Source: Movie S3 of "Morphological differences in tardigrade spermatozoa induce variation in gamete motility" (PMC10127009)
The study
The authors paired a female and a male tardigrade in a thin water droplet under a cover slip and filmed the released spermatozoa with a high-speed camera. They compare Paramacrobiotus sp. (TYO strain), whose sperm have a long acrosome, with Macrobiotus shonaicus, whose sperm have a short one.

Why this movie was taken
It shows sperm beside their computer-traced shapes. Top row: Paramacrobiotus sp.; bottom row: M. shonaicus. Left: unstained inverted phase microscope images (20x objective, red stroboscopic light, recorded at 150 frames per second) of sperm classed as swimming straight or turning. Right: matching plots for straight and turn, in µm from the base (the junction with the mid-piece, at 0,0); red is the tail, blue the head (nucleus plus acrosome). Axis ranges differ between plots. The printed clock runs from 0.000 to 0.127 s. The scale bar is labelled "2" with no visible unit, so its length is unsure.

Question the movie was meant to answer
How do the head and tail of the sperm move during straight swimming and turning in each species?

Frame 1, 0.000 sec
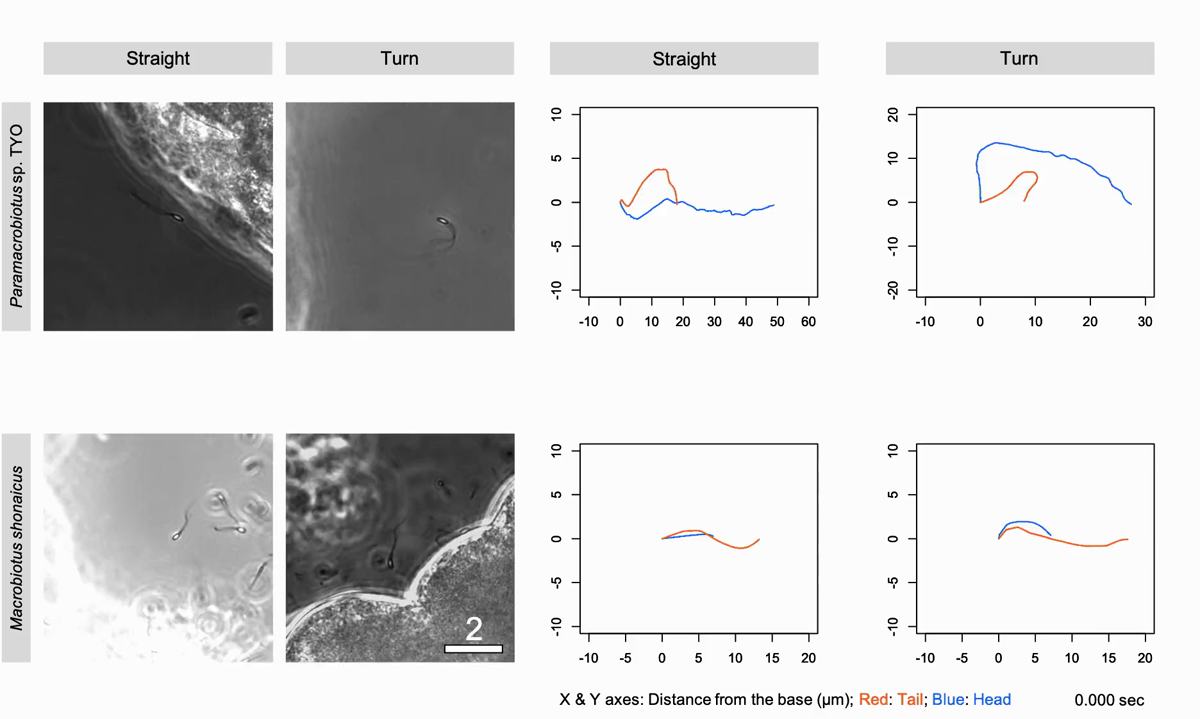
Each cell here is a tardigrade sperm, released into the water around a paired female and male: a head of nucleus plus acrosome and a flagellar tail, joined at the mid-piece. In animal sperm generally, dyneins slide axonemal microtubules to send bends along the tail and push the cell through a viscous fluid where inertia hardly matters. The head has no such motor that we know of, so it is probably bent passively by drag and its own elasticity. The experiment asks how an active tail and a long or short head share the work of swimming straight and turning.

At this instant the sperm look folded at the mid-piece: in the micrographs head and tail both trail from the one end that carries the bright spot, which is probably the mid-piece region. In each plot head and tail are both laid along their own base-to-tip line, so the plots give their shapes but not the fold angle. In Paramacrobiotus the head reaches nearly 50 µm from the base in the straight swimmer, far beyond the tail at about 18 µm. The turning cell's head arches sharply near the base, and its tail curls back. In M. shonaicus the head reaches only about 7 µm, and the tail, carrying a shallow wave, extends to 13–18 µm. A single frame cannot show which end leads or which way bends travel.

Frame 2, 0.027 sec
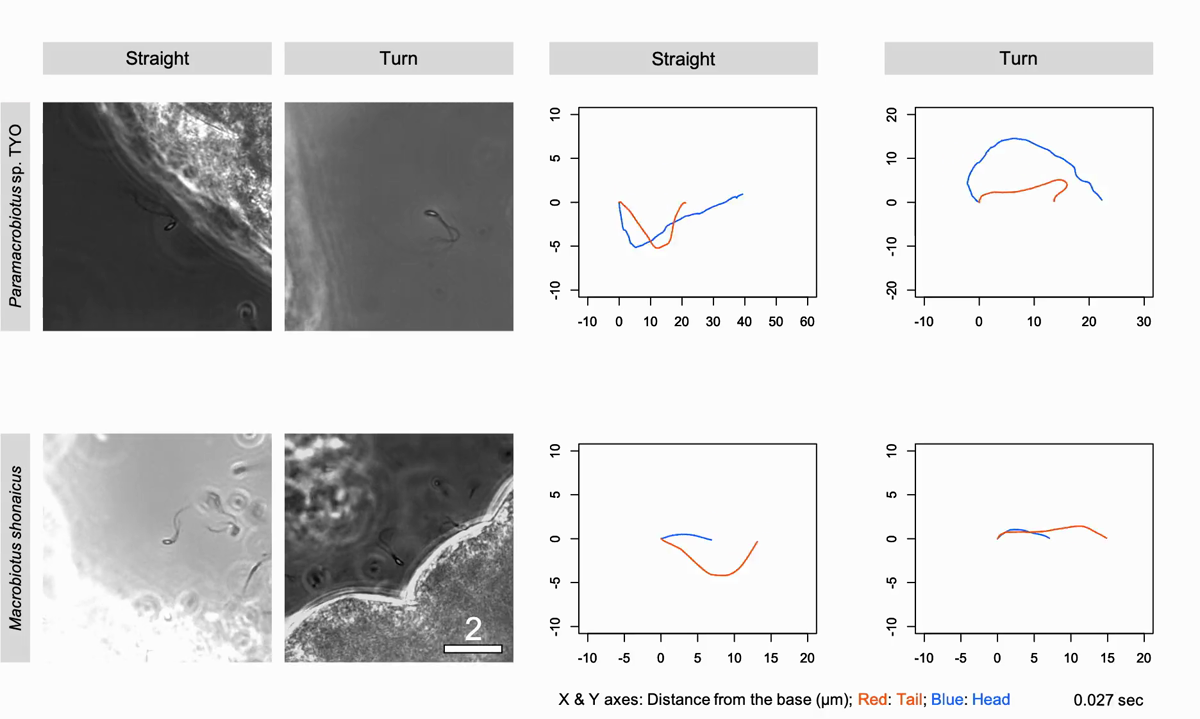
The tails are beating, and the two species' heads respond differently. Over 27 ms the straight Paramacrobiotus tail swings its main bend from one side of the base to the other (about +4 to −5 µm), and the head bends the same way near the base, its far end drawing in from about 49 to 39 µm. The head is probably levered by the tail through the mid-piece and bowed by drag, although active bending is not excluded. In the turning cell, head and tail stay curved to one side while the tail's hook sits farther from the base. With nothing recorded here between the two instants, that may be the same bend moved outward or a later beat.

In M. shonaicus the tail also re-forms its wave, into a bend about 4 µm deep in the straight swimmer, whose mid-piece has swung sharply sideways while its short head barely changes shape. The turning cell's head flattens slightly, and the whole cell tilts. The folded mid-piece end shifts away from the trailing body in the straight M. shonaicus and turning Paramacrobiotus cells, hinting that it leads, though one interval cannot separate progress from beat recoil.

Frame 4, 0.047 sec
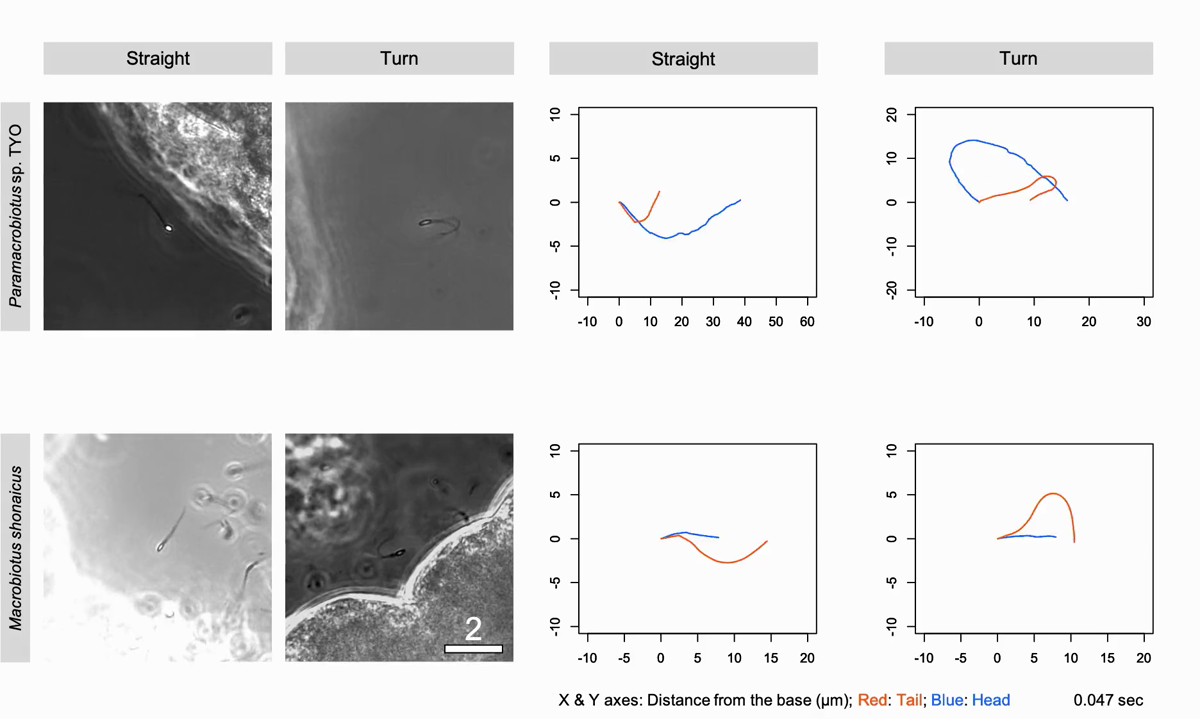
The turning sperm throw a large bend at the tail base, then send it outward, showing base-to-tip travel. In M. shonaicus the nearly flat tail arches about 6 µm high beside the mid-piece; 7 ms later the crest lies about 7 µm out, while the short head stays straight and the cell swings round. The turning Paramacrobiotus tail makes a similar change, its crest moving from about 2 to 12 µm, and its long head loops back past the base. Such one-sided bends probably pivot the cell, a rotation that shows only in the micrographs because head and tail are each plotted along their own axis.

In the straight Paramacrobiotus cell, the head's bend moves from about 5 to 14 µm from the base in 20 ms, so the head carries a travelling bend, probably driven passively. Its traced tail shortens, likely from out-of-plane bending or overlap. The straight M. shonaicus tail flattens, then re-bends more shallowly as the folded mid-piece keeps advancing, supporting it as the leading end.

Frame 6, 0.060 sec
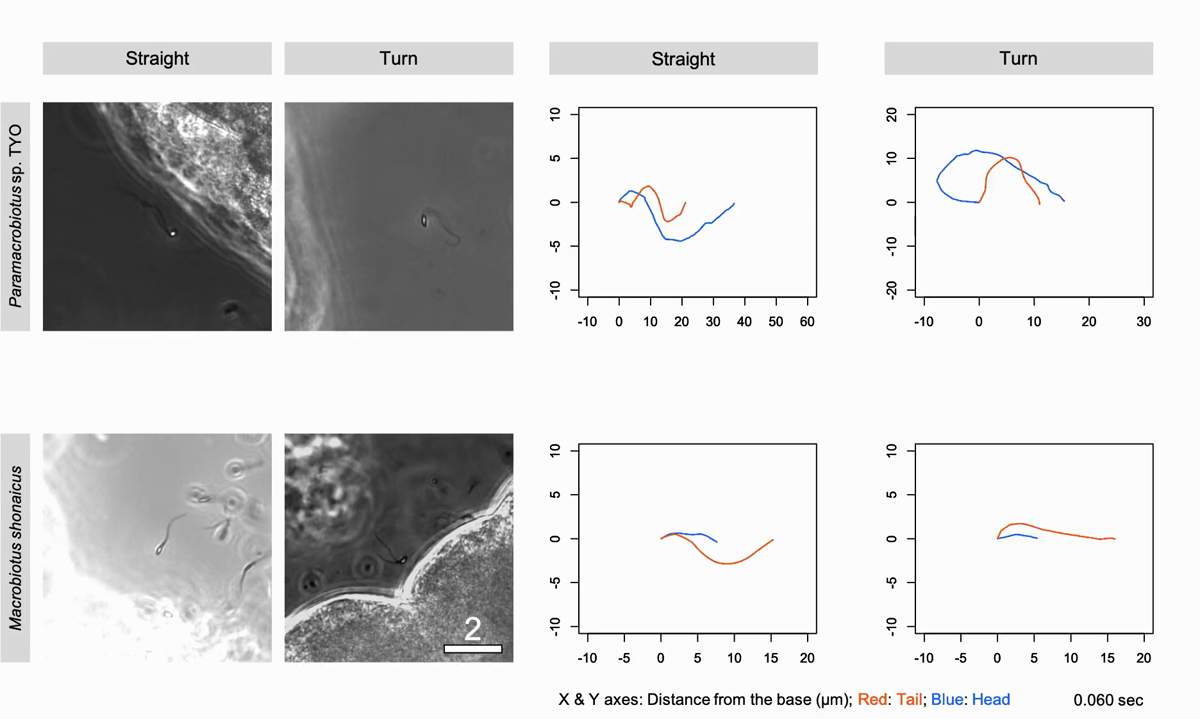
The straight swimmers alternate bends from side to side, while the turning cells keep bending the same way. In straight Paramacrobiotus, a tail trough moves from about 5 to 10 to 15 µm from the base in 13 ms, roughly 0.7 mm/s, with an opposite crest behind it, the clearest base-to-tip wave so far. The head gains a reverse bend near its base while its older bend moves only about 3 µm outward, as expected if the beating mid-piece rocks a flexible, dragging head. The mid-piece edges forward.

The straight M. shonaicus tail flips and returns while its head bows slightly the opposite way, probably recoil. That suggests roughly 75 Hz, but this is the camera's sampling limit.

In turning M. shonaicus, one crest flattens outward and another rises near the base on the same side. Turning Paramacrobiotus raises a 10 µm arch as its mid-piece pivots.

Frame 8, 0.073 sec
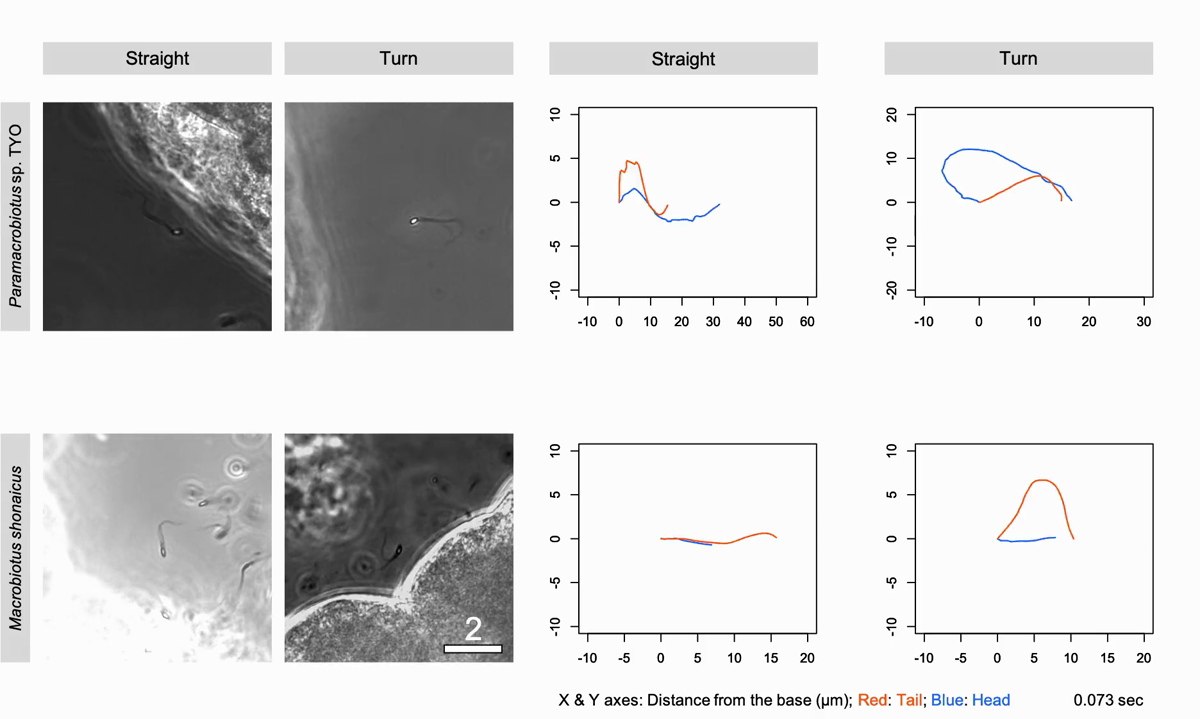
The turning sperm reorient here as their tails keep bending to one side. In M. shonaicus the low arch rises beside the mid-piece, then travels outward, from about 2 to 6 µm, reaching nearly 7 µm high, while the mid-piece swings round. The short head stays nearly straight, as a stiff, passive rod would. In turning Paramacrobiotus the arch moves outward and sinks from about 10 to 6 µm as the mid-piece pivots and advances. Its long head holds its loop, so the whole cell probably steers with a bent head.

The straight Paramacrobiotus tail raises a new crest near its base, and the head bends the same way there. The head's older bend shallows from over 4 to about 2 µm, perhaps as drag and elasticity relax it.

The straight M. shonaicus tail flips sides into a 6 µm arch at 0.067 s, about as high as the turning cell's, then traces almost flat 7 ms later. Bend size alone therefore does not separate the two behaviours; this cell's previous bends were on the other side. Its micrographs run about one camera frame behind the plots, so the sharp hook seen at 0.073 s is this arch. The near-flat shape breaks strict alternation, weakening the 75 Hz estimate.

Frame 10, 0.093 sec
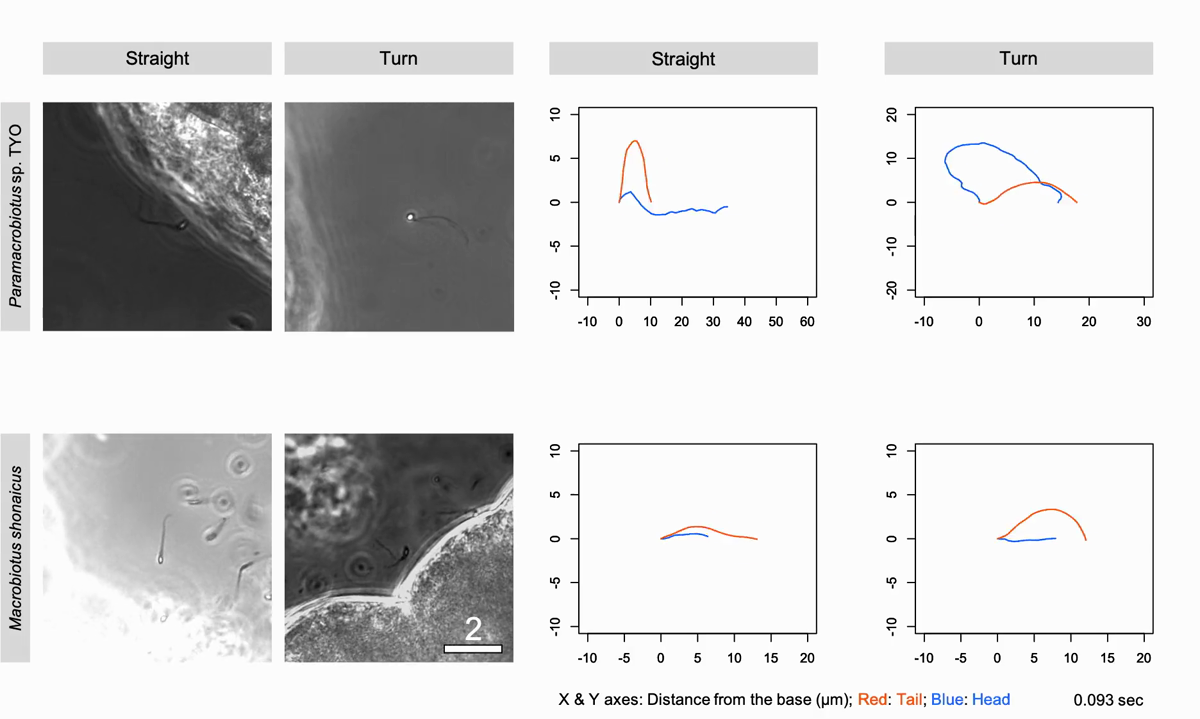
The turning M. shonaicus sperm launches another bend on the same side. Its tall arch gives way to a small crest about 2–3 µm from the base, which in the next 7 ms grows and moves to about 7 µm. The mid-piece swings over as the tail straightens, then swings partly back, so one-sided beats probably turn the cell in steps with recoil. Its short head bows only slightly.

In turning Paramacrobiotus, the tail unbends to a shallower arch reaching farther from the base, while the long head keeps its loop, consistent with steering by a bent head.

In the straight Paramacrobiotus cell, the head's basal bend moves outward and is replaced within 7 ms by a new one, while its outer part flattens; tail forcing probably fades along a flexible head. The tail crests stay on one side here, so sampled alternation is less regular than I suggested.

The straight M. shonaicus mid-piece barely advances while the outer tail is hooked, then moves forward as it straightens.

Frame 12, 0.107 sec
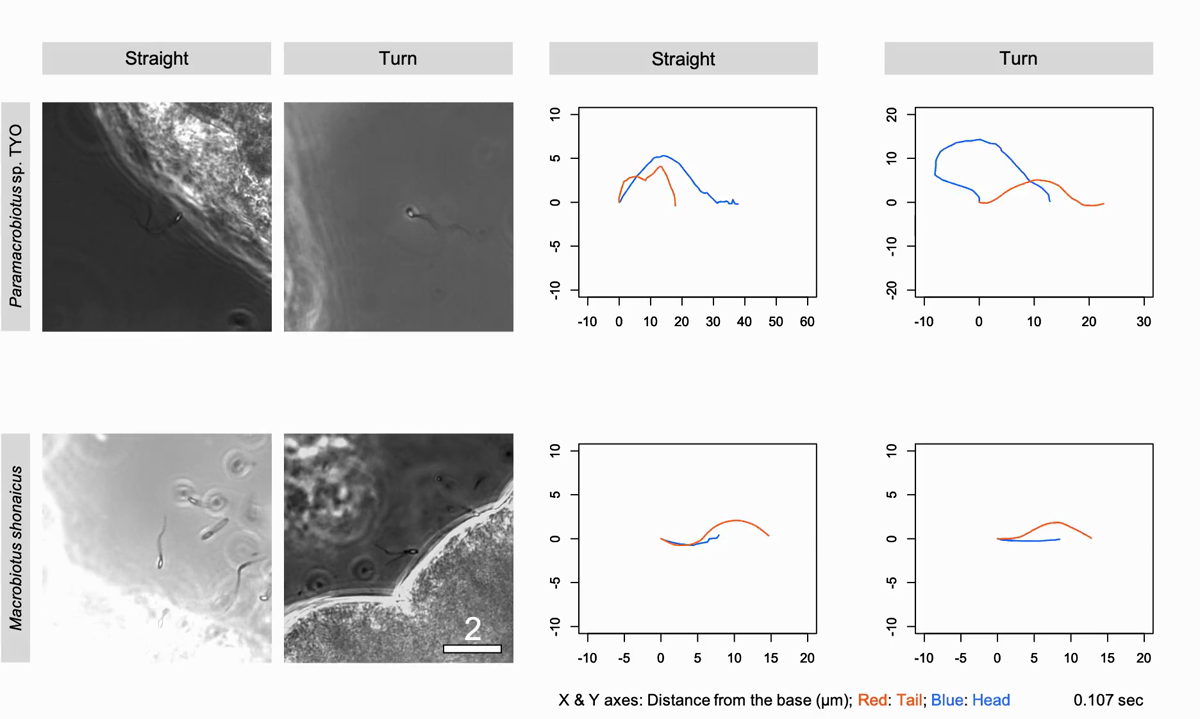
The straight Paramacrobiotus sperm sends matching bends down its tail and long head. The tail crest moves from about 5 to 12 µm from the base in 7 ms, then loses height as a smaller crest rises behind it. The head bend grows from about 1 to 5–6 µm high and travels from about 3 to 9 to 14 µm. The head's far part stays nearly flat, so forcing from the mid-piece probably fades outward. Growth along the way is compatible with passive elasticity, but does not rule out active bending. The mid-piece swings without clear advance.

The turning Paramacrobiotus tail flattens, then re-arches on the same side, while its head keeps the loop.

The turning M. shonaicus mid-piece swings sharply within 7 ms as the tail arch relaxes, then holds, supporting stepwise turning. Its head stays straight.

The straight M. shonaicus tail forms an opposite bend near the base with a crest farther out. Its head dips the same way, so the earlier opposite-bowing recoil is not consistent, although overlap could affect this trace.

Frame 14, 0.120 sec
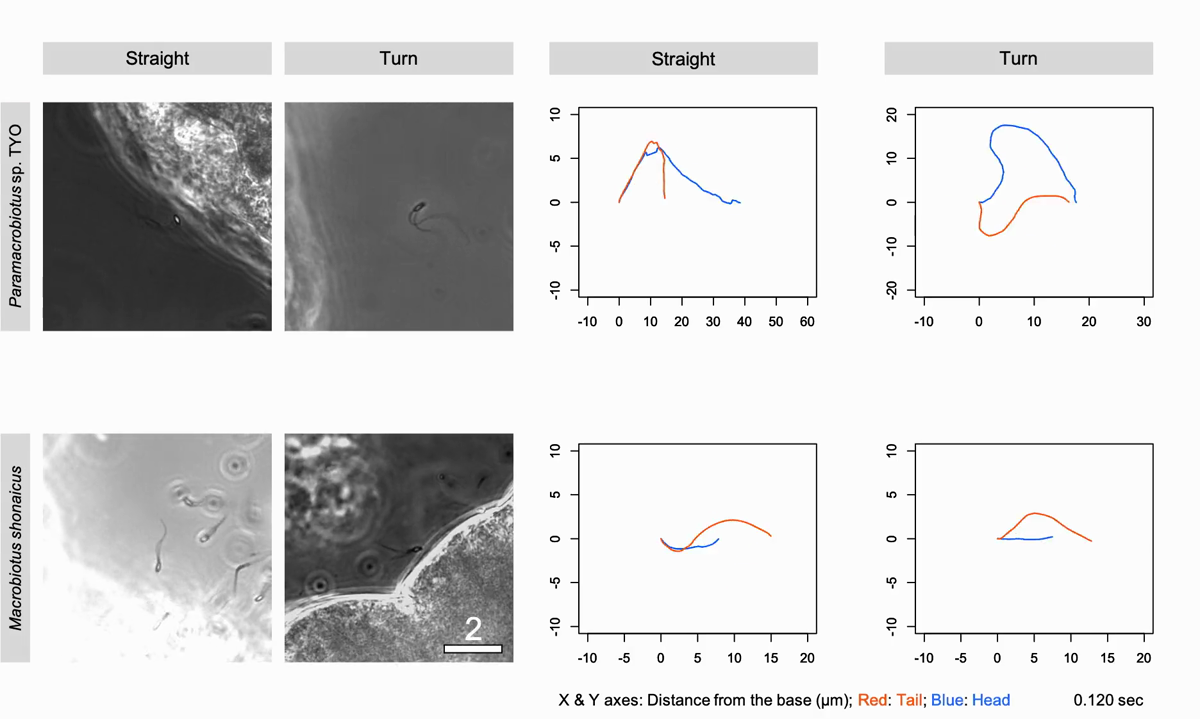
The turning Paramacrobiotus sperm now pivots as head and tail bend together. Its tail builds an opposite bend beside the mid-piece, from almost flat to about 4 and then 8 µm deep, while the older crest sinks. The long head gains a reverse curve near its base, and its loop no longer reaches behind the base as the mid-piece swings. The beating tail probably rocks the mid-piece and levers the flexible head, so this turn includes a reversal of the tail bend as well as repeated same-side bends.

The straight Paramacrobiotus head replaces its fading bend with a new basal one, which grows to about 6 µm high as the tail crest moves outward. These two tail-and-head shapes resemble those at 0.093 and 0.100 s, so the beat appears to recur about every 20 ms (roughly 50 Hz).

The straight M. shonaicus tail and short head mirror their shapes every 7 ms, and the mid-piece edges forward. This again allows roughly 75 Hz, though aliasing could hide either rate.

The turning M. shonaicus tail raises another same-side arch beside a straight head. Its basal arches have recurred roughly every 27 ms, each again on the same side.

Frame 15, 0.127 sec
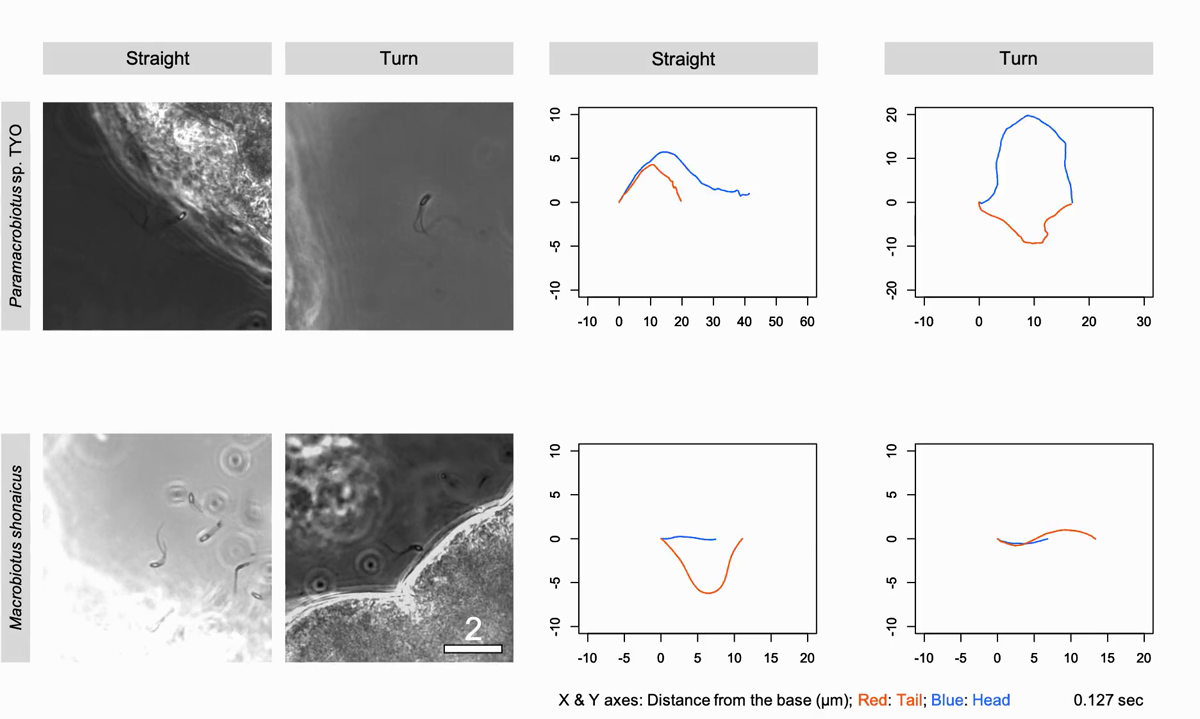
The straight M. shonaicus sperm throws another large bend. Within 7 ms the shallow bend beside its mid-piece deepens from about 1 to 6 µm and moves from about 2 to 6 µm along the tail, while the short head stays almost straight. It matches in size the arch this cell made on the opposite side at 0.067 s, after which the cell kept advancing, so a large bend need not begin a turn. The opposite sides of these bends may cancel their steering. The mid-piece's sharp sideways swing in the micrograph probably belongs to the previous traced shape, because the micrographs lag by about one frame. The changed bend size makes the mirror pattern inexact.

In turning M. shonaicus, the tail crest moves outward and flattens, a slight opposite bend appears near the base, and the mid-piece tips back. Its beat is thus biased to one side rather than strictly one-sided.

The turning Paramacrobiotus tail carries its new bend from about 2 to 10 µm, while its long head opens into a broad arch about 20 µm high and the mid-piece pivots and advances. The straight cell's head bend moves outward as its tail crest sinks and its mid-piece edges toward the neighbouring animal, fitting a flexible head rocked by the tail.

